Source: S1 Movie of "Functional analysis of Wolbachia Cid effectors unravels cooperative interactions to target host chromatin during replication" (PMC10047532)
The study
The authors express the Wolbachia wPip proteins CidA and CidB, which are involved in cytoplasmic incompatibility, in cultured Drosophila melanogaster S2R+ cells, as normal or mutant fluorescent fusions, alone or together, and follow where they go and how the cells behave.

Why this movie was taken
It is part of the basic description of cells given CidB without CidA. Live transfected S2R+ cells express fCidB (superfolder GFP fused to CidB, variant IV(a/2)) and free mKate2, a red fluorescent protein made from the same construct through a self-cleaving T2A peptide, under the Actin5C promoter. Three panels show the same field: left, fCidB (grey); middle, mKate2 (grey); right, merge (fCidB cyan, mKate2 magenta). Arrows in the first frame point towards the nuclei of two cells with different fCidB levels. There is no DNA dye channel. One frame every 15 min; the printed clock runs from 00:00 to 09:30 (h:min). Scale bar 10 µm. The exact microscope for this movie is not stated.

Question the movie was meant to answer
How do cells expressing different levels of CidB behave over several hours, and does the level matter?

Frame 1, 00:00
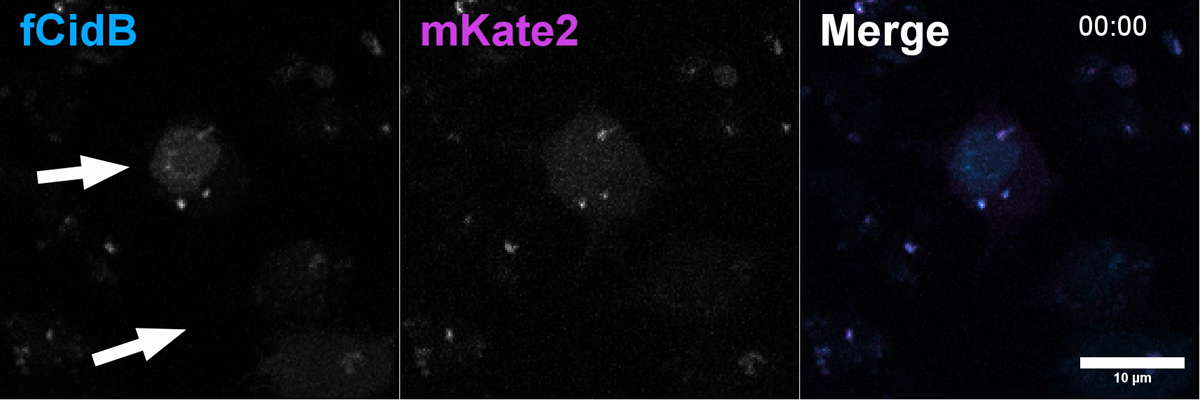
These Drosophila S2R+ cells are making a Wolbachia toxin without its antidote. In mosquitoes and transgenic flies, CidB acts in cytoplasmic incompatibility, in which paternal chromatin fails at the first embryonic division; CidA binds CidB and counteracts it. CidB carries a deubiquitylase domain, but its critical targets remain unsettled (PMC6881146). Here Actin5C drives one transcript, and T2A separates fCidB from mKate2 during translation, so mKate2 reports construct expression and outlines the cell while fCidB goes where CidB takes it. With expression varying between transfected cells, the experiment can ask whether dose decides if a cell stays interphase, divides or dies.

At the start, the upper cell is intact and apparently in interphase: fCidB is concentrated in a rounded, off-centre compartment about 7 µm across, matching the nucleus the arrow indicates, while mKate2 spreads through nucleus and cytoplasm. Nuclear retention or import therefore probably acts on CidB itself, though no DNA dye confirms the boundary. The second arrowed cell expresses far less and shows only a faint, nucleus-sized fCidB signal. A third cell, at the field edge, differs in kind: it has a diffuse, non-nuclear fCidB-channel signal, more than half as strong as the upper nucleus, with hardly any mKate2, so intact fCidB cannot be assumed there. Puncta bright in both channels, including outside clearly expressing cells, are probably autofluorescent granules or debris rather than CidB assemblies. Neither death nor division is evident yet.

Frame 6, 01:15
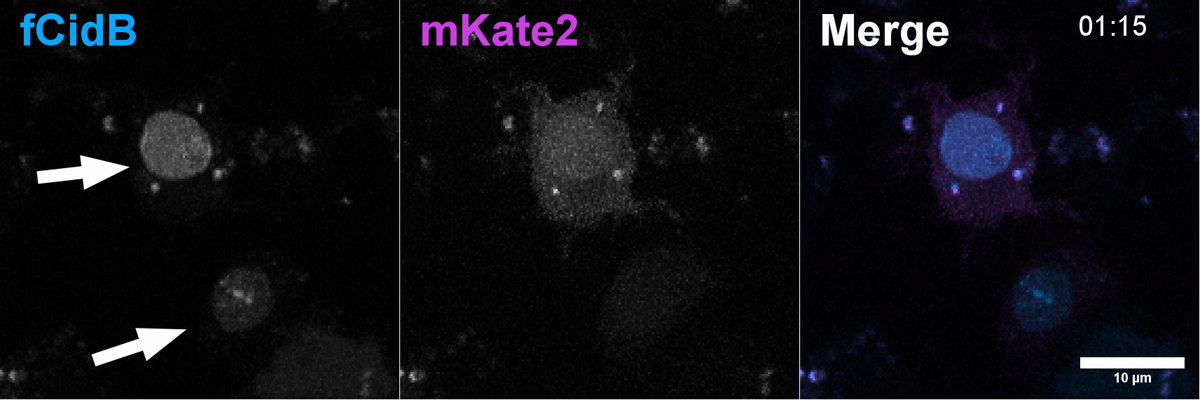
Both cells stay in interphase and keep accumulating CidB, but it is organised differently in each nucleus. In the upper cell, nuclear fCidB rises in every frame and about doubles by 01:15 while the nucleus stays near 7 µm across; mKate2 doubles with it, so continued synthesis is the likely cause. mKate2 remains both nuclear and cytoplasmic while fCidB is almost entirely nuclear, strengthening the case for CidB-specific import or retention. This cell also spreads and extends thin processes, so the high dose has not yet visibly damaged it.

In the low expresser, nuclear fCidB also about doubles, and a bar about 1.5 µm long, apparent by 00:30, persists and changes orientation, looking more broken by 01:15. mKate2 shows no matching bar, which argues against an autofluorescent granule. It superficially resembles a metaphase plate, but the surrounding nuclear pool stays confined and the cell does not round up; in this study's cells that also make CidA, CidB-coated mitotic chromosomes form a plate spanning most of a rounded cell. A local fCidB assembly is more likely. In the study's Hoechst-stained cells, similar CidB bars and foci lie on or beside the heterochromatin around the nucleolus, so that is the probable site; without a DNA dye here it remains a guess.

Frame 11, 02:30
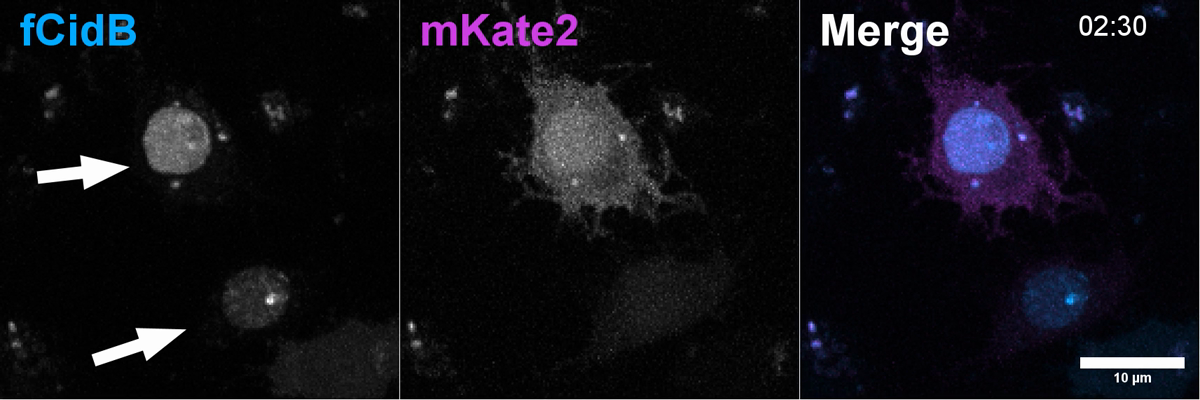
Both cells are still in interphase and still loading CidB into their nuclei: by 02:30 nuclear fCidB has risen by about a third in each since 01:15, without any change in nuclear size. The low expresser's fCidB assembly also goes from a bar to a compact focus. The bar keeps turning and is still elongated at 02:00. By 02:15 it is a bright spot off-centre in the nucleus, and it stays that way at 02:30. Either the assembly has condensed, or the bar has rotated to be seen end-on; one optical view cannot separate these. A bar that lasts about 90 minutes inside a confined nuclear pool, then becomes a single spot with no separation into two masses, further weakens the metaphase-plate reading.

The high expresser keeps its nuclear fCidB pool and remains active: its mKate2-filled body draws in around 01:30, then respreads with branching processes that change every frame. Its cytoskeleton and adhesion therefore still work, and this CidB dose has not caused visible collapse.

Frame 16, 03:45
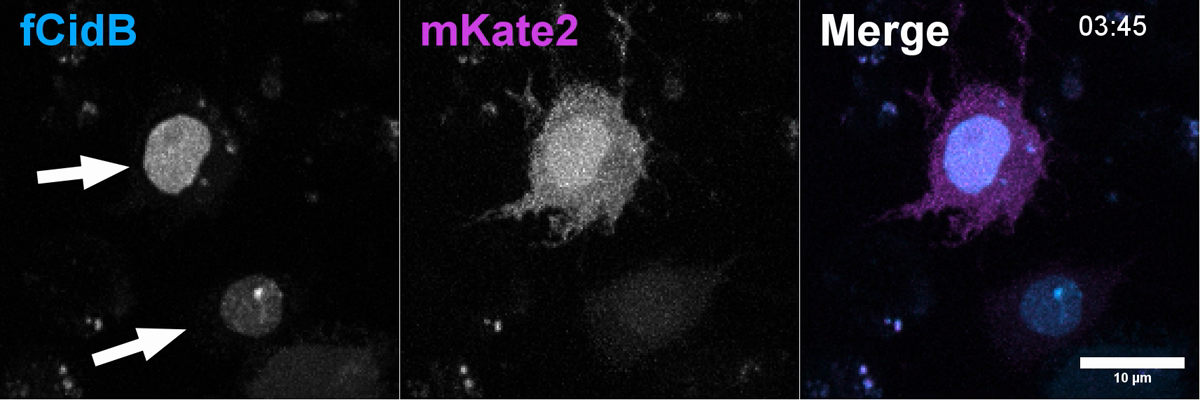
The low expresser's CidB assembly is not condensing for good. The spot seen at 02:30 is a short bar again by 02:45, stays elongated through 03:30, when bright patches gather around it, and is a compact spot with a faint tail at 03:45. That reversal favours a persistent rod that tilts or turns within the nucleus, although reversible reshaping remains possible. Nuclear fCidB stays confined around it and the cell remains spread, so interphase still fits best.

In the high expresser, which has gained another quarter in nuclear fCidB since 02:30, the nucleus goes from nearly round to flattened and then notched on one side between 03:15 and 03:45. Its sharp fCidB edge argues against envelope breakdown; cytoskeletal forces or a neighbouring organelle probably deform it. A dimmer nuclear patch may be the nucleolus partly excluding CidB, as in the study's Hoechst-stained cells, where a CidB-free hole lies beside the bright heterochromatin. The cell also sends a long, thin process toward the low expresser by 03:15, no longer visible at 03:45, so its cortex is still remodelling. Neither dose has visibly caused division or death yet.

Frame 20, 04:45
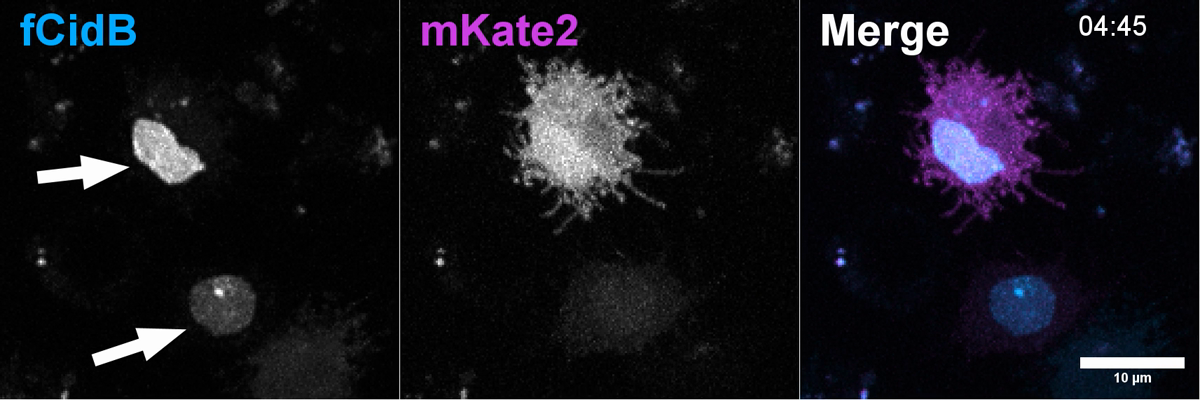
The high expresser's nucleus has begun to shrink and buckle, the first sign that this cell may be in trouble. The 03:45 notch was transient: the nucleus is a smooth oval at 04:00 and still rounded at 04:15. By 04:30 one side is flat with angular corners, and by 04:45 the nucleus is narrow, lobed and clearly smaller in this optical plane. fCidB brightens as it narrows, so the pool is probably being concentrated rather than lost, and its sharp edge means the nucleus still retains it. An mKate2-poor cytoplasmic region lies against the flattened face, so a vacuole or organelle may be pressing on it; early pyknosis is the other possibility.

The cell swaps its few long processes for a dense fringe of short ones by 04:45, suggesting its edge is retracting, though earlier withdrawals reversed. The low expresser keeps a round nucleus, a compact CidB focus and a spread body, so the two cells may be diverging with dose.

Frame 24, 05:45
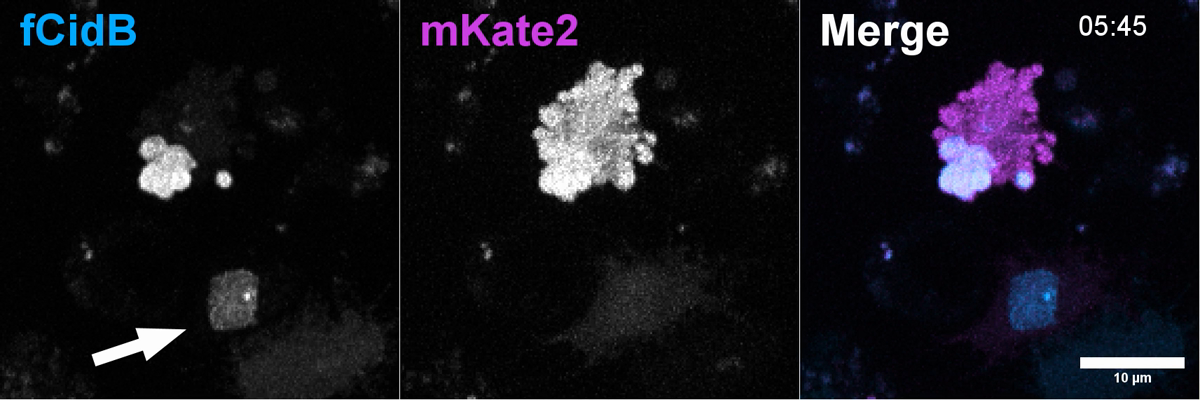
The high expresser is now dying, in a way that looks apoptotic. At 05:00 it still extends thin processes around an angular nucleus; by 05:15 it has withdrawn most of them and its edge is beading, and by 05:30 rounded blebs cover the margin. In other cells, caspase-activated ROCK drives the actomyosin contraction that produces such blebs and helps tear the nucleus (PMC8508646). The nucleus then pushes out a thin arm at 05:30, and by 05:45 is a cluster of rounded lobes with a seemingly separate fragment about 1.5 µm across inside a bleb. This supports the pyknosis reading of 04:45 over simple organelle pressure. mKate2 stays inside, so the plasma membrane has probably not ruptured, and fCidB stays with the nuclear pieces, with no clear release into the cytoplasm.

The low expresser spreads and elongates, its CidB rod still alternating between bar and spot; its nucleus turns squarish and slightly smaller at 05:45, perhaps from cytoskeletal tension. The contrast fits dose-dependent toxicity, but one cell per dose, without a caspase marker or mKate2-only control, cannot exclude expression load or phototoxicity.

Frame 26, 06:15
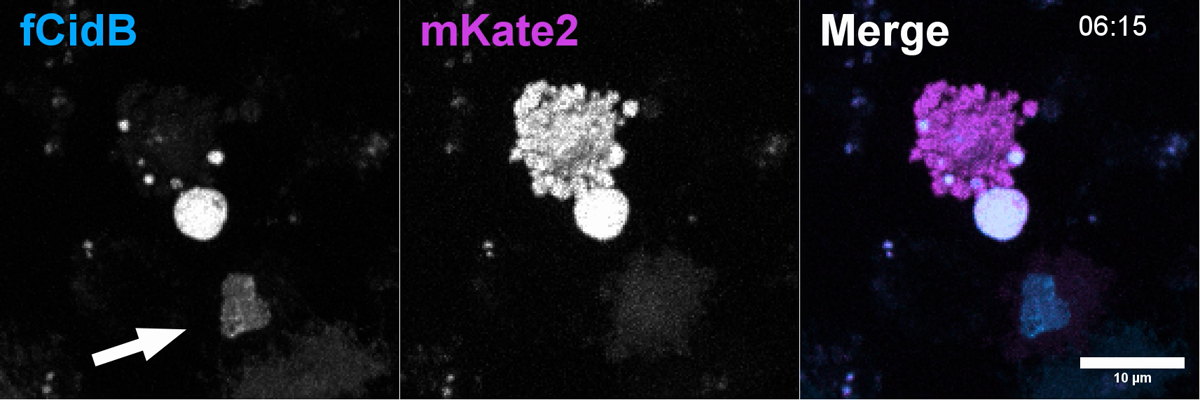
The high expresser is breaking up, with its nucleus fragmenting and the largest piece leaving the main cell body. The lobes of 05:45 merge into one rounded mass with a dimmer interior by 06:00, so most were still connected. By 06:15 that mass is a smooth, bright sphere about 5 µm across, attached at the margin with almost no cytoplasmic rim. Meanwhile the one clearly separate fragment becomes several, scattered among the blebs, which fits apoptotic nuclear fragmentation and budding of apoptotic bodies. mKate2 stays in the body and sphere, so gross membrane rupture still looks unlikely, and fCidB remains concentrated in the nuclear pieces.

The low expresser now shows the first signs that its own nucleus is in trouble. The single rod or focus gives way to several uneven patches at 06:00, then weak texture; it may have dispersed or left the focal plane. The nucleus becomes angular and notched, and its area in this plane has fallen by about a quarter since 05:15, as the high expresser's did while buckling about an hour and a half earlier. The cell also pulls in its elongated ends and becomes more compact. An earlier notch in the high expresser reversed, and this cell shows no clear blebbing, so early death is not yet certain.

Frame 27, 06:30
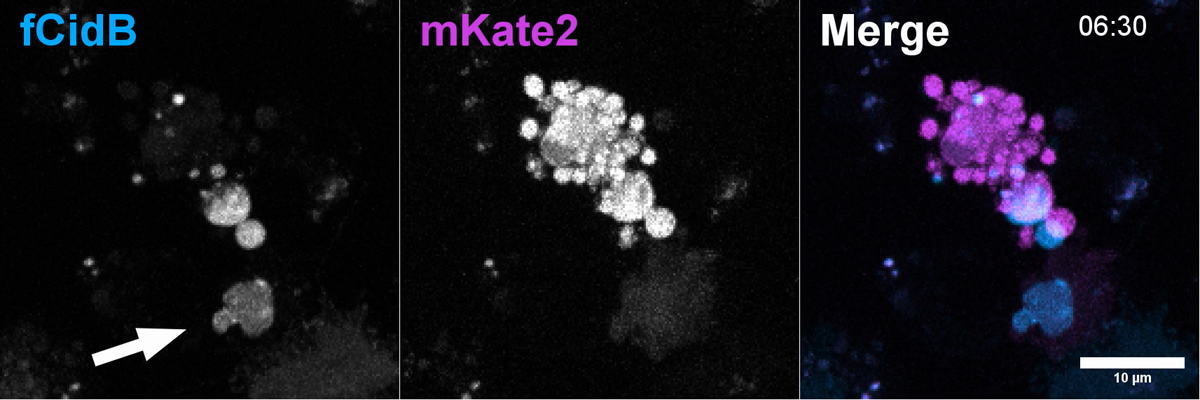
The high expresser's largest nuclear piece has now fragmented further, and its blebs are becoming separate bodies. The 5 µm sphere of 06:15 is replaced by a lobed mass of about 4 µm and a satellite of nearly 3 µm, both rich in fCidB, so they probably came from that sphere. The cell margin has resolved into rounded, mKate2-filled beads, some apparently detached, as expected of apoptotic bodies. Most still hold mKate2, so their membranes are probably sealed. The satellite's fCidB and mKate2 outlines are offset, most likely because it moved between channel exposures, so this does not show CidB separating from mKate2.

The low expresser's nucleus now has a lobe about 2 µm across and a deep cleft on one side. fCidB fills the lobe and stays confined, so nuclear retention holds. The lobe sits in a rounded bulge of the cell margin, so the envelope may be herniating into the cortex or being pulled there by the cytoskeleton; early death is possible, although the cell remains spread. Its nuclear fCidB is only about what the high expresser carried near 02:00 and tolerated for over two hours before buckling, so nuclear concentration alone would not predict this failure.

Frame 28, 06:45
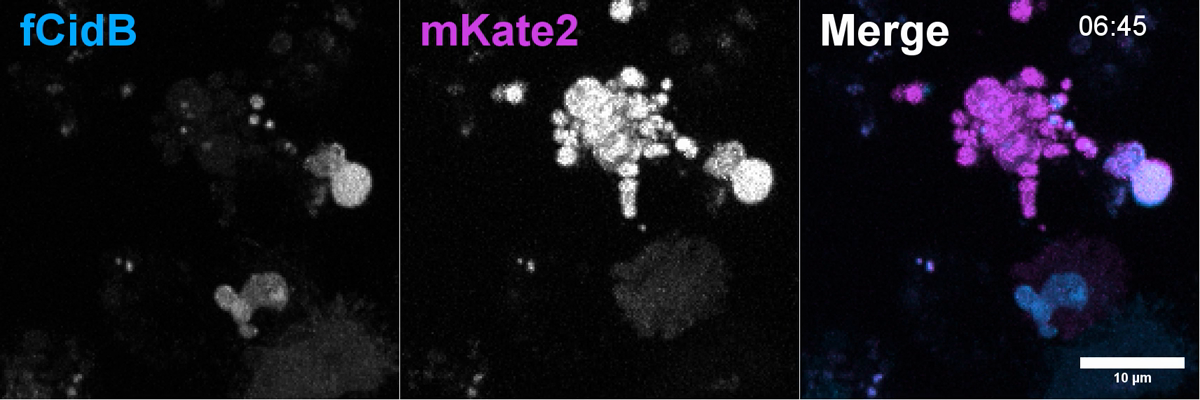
The low expresser's nucleus is now deforming severely, while the high expresser finishes dispersing. In the low expresser, the side lobe of 06:30 has become two lobes at the same end of the nucleus, about 2 and 1.5 µm across, joined by a neck to a larger mass of about 4 µm. Both lobes reach the cell edge. fCidB fills all three parts and stays confined, so nuclear retention persists. This resembles the high expresser's nucleus at 05:45, an hour earlier, and makes early death more likely than a local herniation. The cell has lost its angular corners and rounded, and next to the lobes its dim mKate2 margin is cut into small knobs, possibly the first blebs. Lower dose may delay toxicity rather than prevent it.

The fCidB-rich nuclear bodies, apparently a sphere of about 4 µm and an irregular partner, now lie roughly 10 µm from their previous position, detached and probably drifting. They still hold mKate2, as do the remnant's beads and a beaded strand, so many membranes probably remain sealed. New fCidB-poor, mKate2-filled bodies nearby are probably scattered apoptotic fragments.

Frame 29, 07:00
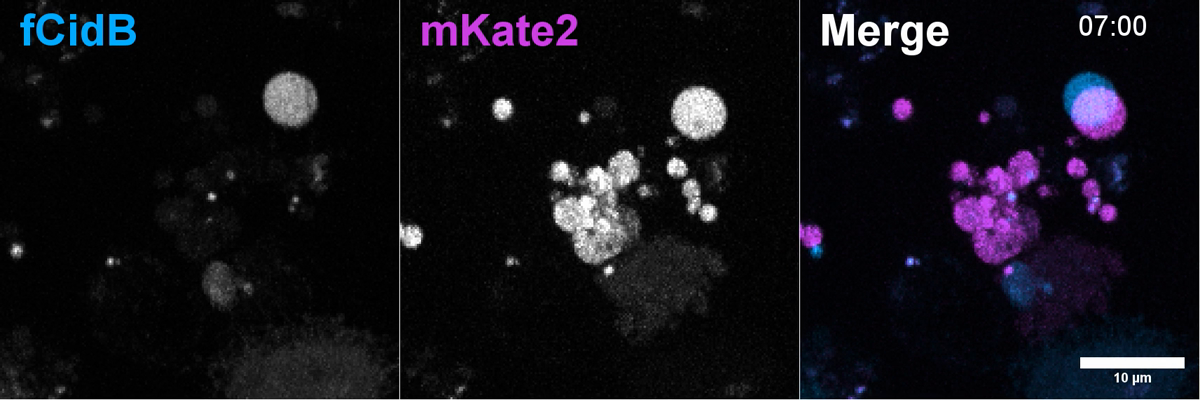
The low expresser's nucleus is collapsing, and its edge is probably starting to bleb. The lobed nucleus of 06:45 is reduced in this plane to an oval of about 3 by 4 µm at the cell's edge, with a small satellite apparently joined to it by a thin bridge. Its summed fCidB in this plane drops to about a third. Cytoplasmic fCidB does not rise, although spilling that much of the pool should have brightened it visibly, so the missing part has probably left the plane or been lost from the cell's pool. mKate2 keeps its level and the cell its 10 µm spread, so the membrane is still sealed. The margin, however, is now cut into rounded lobes of 1.5–2 µm, making early death more likely than at 06:45.

The high expresser's remains continue to separate: its beaded cluster loosens and now touches the low expresser, probably by drifting. S2-type cells can engulf debris, but no uptake is evident. The detached fCidB-rich sphere now measures about 5 µm, and its irregular partner is no longer distinct, so it has swollen, fused or come better into focus. Its offset channel outlines suggest movement between exposures, and both proteins remain inside, arguing against rupture.

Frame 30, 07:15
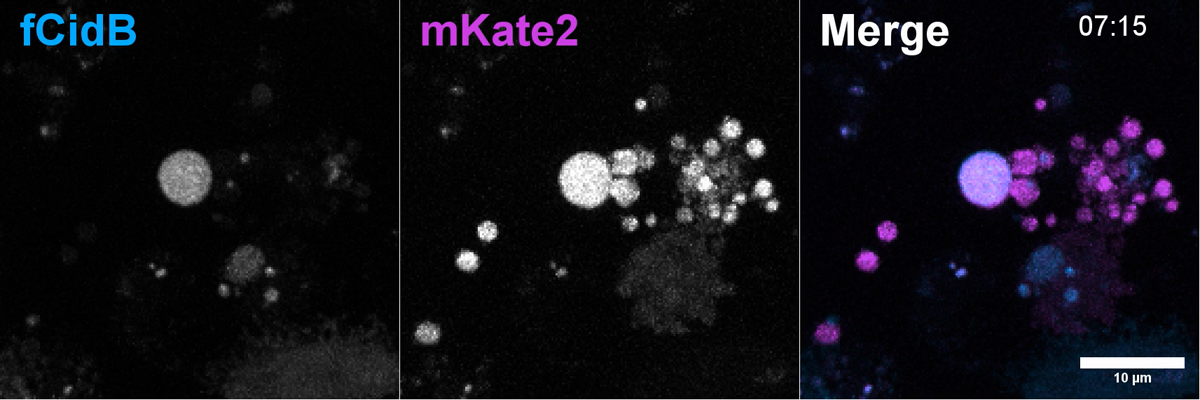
The low expresser's nucleus now looks as if it is fragmenting. Its main fCidB-filled body is a rounded mass about 3.5 µm across, and where 07:00 showed one small satellite there are now three, each about 1 µm. They carry fCidB without matching bright mKate2, so they are more likely pieces of this nucleus than debris from the neighbour, although lobes still joined outside the focal plane would look the same. The cell stays spread and holds its mKate2, but its margin is deeply notched into rounded lobes, as expected of small blebs. Nuclear breakdown and blebbing therefore seem to overlap here, as in the high expresser, with nuclear distortion again visible first; the blebs are smaller and, at this low mKate2 level, hard to see.

The high expresser's beaded cluster has come apart into many bodies, mostly 1–2 µm, that still hold mKate2. The 5 µm sphere has drifted again, but its fCidB and mKate2 outlines now nearly coincide, supporting motion as the cause of the earlier offset and confirming that both proteins share this body.

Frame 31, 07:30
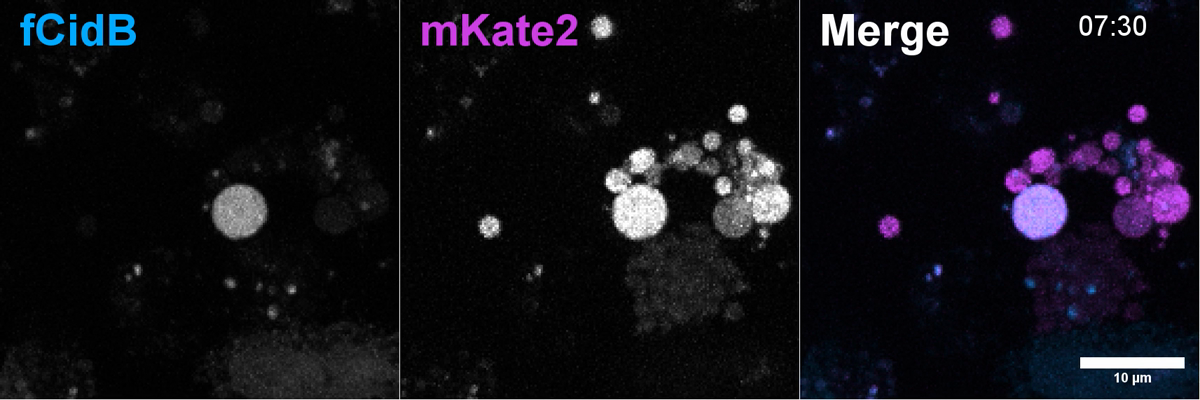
The low expresser no longer shows a recognisable nucleus in this plane. The rounded fCidB body of 07:15, about 3.5 µm across, is gone, leaving three bright foci of about 1 µm and one or two fainter ones. It may have broken up or moved out of focus; release of its fCidB is less likely, because cytoplasmic fCidB does not rise. The foci fit continued nuclear fragmentation. The cell keeps its dim mKate2 and its spread, so gross membrane rupture is not evident, but rounded lobes of 1.5–2 µm now ring it and one equally dim body of about 2 µm lies just off its edge, probably a bleb pinching free. That makes an apoptosis-like course likely for this cell too, about two hours behind its neighbour.

The high expresser's remains now form an arc around a dark gap. Two mKate2-filled bodies of about 4 µm appear among the smaller ones, one with faint fCidB; blebs may have fused or swollen, or larger fragments may have drifted into view. The sphere moves about 6 µm but keeps its 5 µm diameter and both proteins, so its membrane is probably still sealed.

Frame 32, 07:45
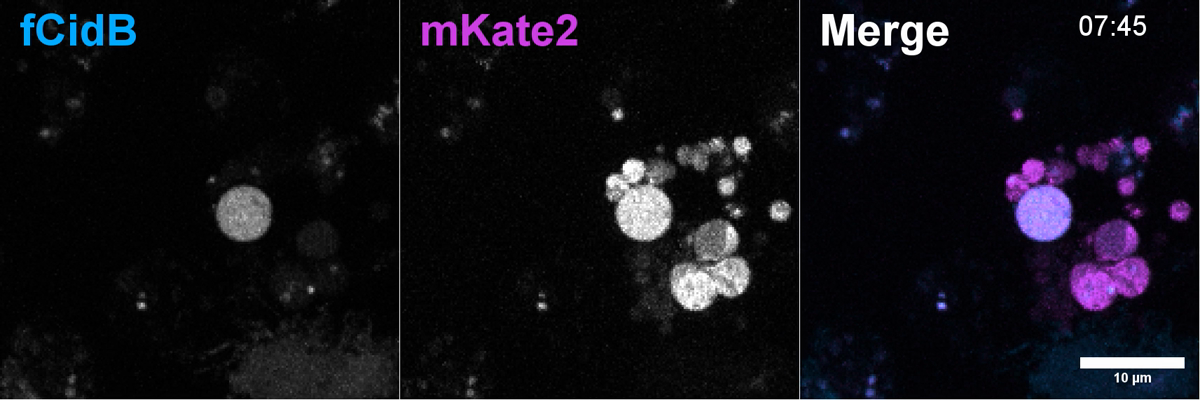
The low expresser is now coming apart. At 07:30 its dim mKate2 still filled a lobed area about 10 µm across; now a cluster of rounded pieces of 1–2 µm remains along one side, with one or two dim ones farther off, and its fCidB foci are mostly gone. The surviving pieces are as bright in mKate2 as the intact cytoplasm was, so the cell has more probably broken into sealed blebs than leaked through a ruptured membrane. Some of the loss is only apparent, because brighter bodies now cover part of the area, and a focus change could add to it. A neighbouring mKate2-poor cell now shows a fibrous, fringed edge, so a focus shift or that cell's own spreading may contribute.

Where the low expresser lay, there are now two mKate2-rich bodies of about 4 µm, beside the dimmer one with faint fCidB. They are several times brighter than its cytoplasm, so at least one is probably a drifting apoptotic body from the high expresser, though concentrated blebs from the low expresser are possible. The dimmer body has gained a bright crescent, either an overlapping fragment or an mKate2-rich part of the body itself. The fCidB-rich sphere barely moves and retains both proteins, so its membrane still appears sealed.

